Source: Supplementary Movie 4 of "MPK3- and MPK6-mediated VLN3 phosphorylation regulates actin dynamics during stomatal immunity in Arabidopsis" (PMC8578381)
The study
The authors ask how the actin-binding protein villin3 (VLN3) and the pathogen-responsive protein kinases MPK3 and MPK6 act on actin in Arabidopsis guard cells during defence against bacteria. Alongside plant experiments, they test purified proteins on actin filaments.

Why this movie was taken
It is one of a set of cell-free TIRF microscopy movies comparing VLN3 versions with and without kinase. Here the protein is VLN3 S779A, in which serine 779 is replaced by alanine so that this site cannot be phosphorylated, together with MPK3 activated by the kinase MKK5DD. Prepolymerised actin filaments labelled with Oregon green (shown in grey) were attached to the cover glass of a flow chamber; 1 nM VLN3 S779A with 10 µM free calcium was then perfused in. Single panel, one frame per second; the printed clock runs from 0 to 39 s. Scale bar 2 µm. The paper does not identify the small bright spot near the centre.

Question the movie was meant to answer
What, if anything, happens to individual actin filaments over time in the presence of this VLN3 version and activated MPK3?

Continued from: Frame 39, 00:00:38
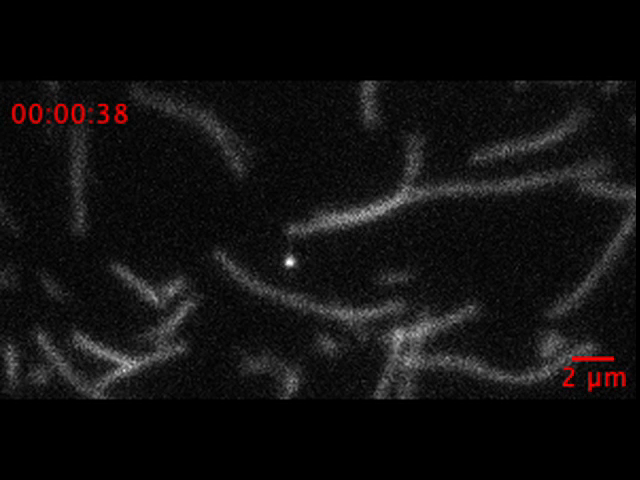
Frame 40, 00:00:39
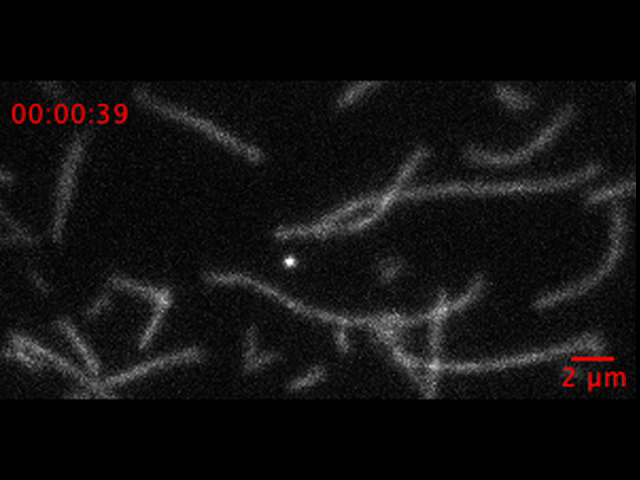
The contact between the upper 8.5 µm piece and the central filament proves loose: by 39 s they part along their middle, leaving an open loop between touching left ends and a crossing further right. VLN3 S779A might crosslink a point or two, but no tight bundle has formed.

The lower filament's left half now meets the loose strand to its right, giving one curve of about 14 µm, while the right half approaches from below at an angle. Neither contact restores the smooth 21 µm filament, so the break still stands, and one second of end contact is not evidence of annealing. At left, two short strands form a corner too sharp for intact actin, so their ends are probably touching.

The upper filament's left half remains near 6.5 to 7 µm, about 30 s after its break. Actin here therefore breaks internally with little end loss. Severing by VLN3 S779A probably persists with activated MPK3, but comparison with unmodified VLN3 and no-VLN3 controls must show whether serine 779 matters.

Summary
Villins are made of gelsolin-like domains plus a headpiece. In other work, plant VLN3 bundles, caps and, with calcium, severs actin [PMC3426786], probably by loosening contacts between neighbouring subunits. Here, purified filaments bend and slide thermally on the glass while 1 nM VLN3 S779A, activated MPK3 and calcium act on them. At 0 s the longest filaments are largely continuous. The upper one has a possible break at 5–6 s, though overlapping ends could explain it. Between 8 and 9 s it clearly parts at a bend into pieces of about 6–7 and 13 µm. The right piece is probably cut again between 21 and 23 s, falling from about 12 to 8.5–9 µm. The lower filament bends sharply at 36 s and by 38 s is two pieces of about 9–10 µm. The central filament goes from 15.4 µm (to 6 s) to 14–14.5 µm (from 12 s), perhaps a small cut hidden in a tangle. Other candidates were mostly loose contacts between separate filaments. The new pieces show no obvious end loss, and no stable bundle forms, so the main lasting change is occasional internal breakage.

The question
Individual filaments fragment, but slowly: the authors mark four sites in 39 s, matching the 5–6, 8–9, 21–23 and 36–38 s events. The 8–9 s break is the best evidence; the last two are probable cuts whose exact moments are hidden by crossing strands. Piece lengths roughly add up, favouring severing over end depolymerisation. The companion movies put this in context. With activated MPK3 alone, long filaments mostly persist and no sites are marked, so light or handling alone is a poor explanation. VLN3 alone has about four marked sites, and VLN3 with MKK5DD but no MPK3 about six. VLN3 with activated MPK3 has more than twenty, and mostly short pieces remain by about 33 s. The S779A movie thus resembles unphosphorylated VLN3: severing persists, but the strong increase with active MPK3 is absent. That suggests serine 779 is needed for the increase. These are single fields with different amounts of actin, so the counts are not rates, and no movie here shows phosphorylation itself. Break rates per filament length over many fields would settle it.

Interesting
First, the three best breaks occur at bends, yet the far-right filament curls into a J at 21 s and survives. Strain may help a bound villin break actin without being sufficient. Confidence is low to moderate, because bends also attract the eye and conceal crossings. Break frequency could be compared with measured curvature, ideally with labelled VLN3.

Second, the upper filament's left half stays near 6.5–7 µm for about 30 s after its break, although it partly leaves the view between 32 and 37 s. The central filament likewise holds its length for some 18 s after losing about a micrometre in one step. VLN3 S779A might cap new barbed ends, an activity reported for VLN3 [PMC3426786], but ordinary depolymerisation could be too slow to resolve here. I am confident that large steady end loss is absent, not of capping. Longer recordings with polarity-marked filaments after dilution, or with added monomer, would test this.

Third, filaments repeatedly touch and separate, including the pair lying together from 34 s that opens by 39 s. Several apparent cuts, such as those on the left at 22 s and upper right at 31 s, were separate pieces whose ends had met. At 1 nM, VLN3 may be too sparse to crosslink while still able to sever. Confidence in reversibility is fairly high; the cause is a guess. A VLN3 concentration series with a no-VLN3 control, measuring contact lifetimes, would test it.

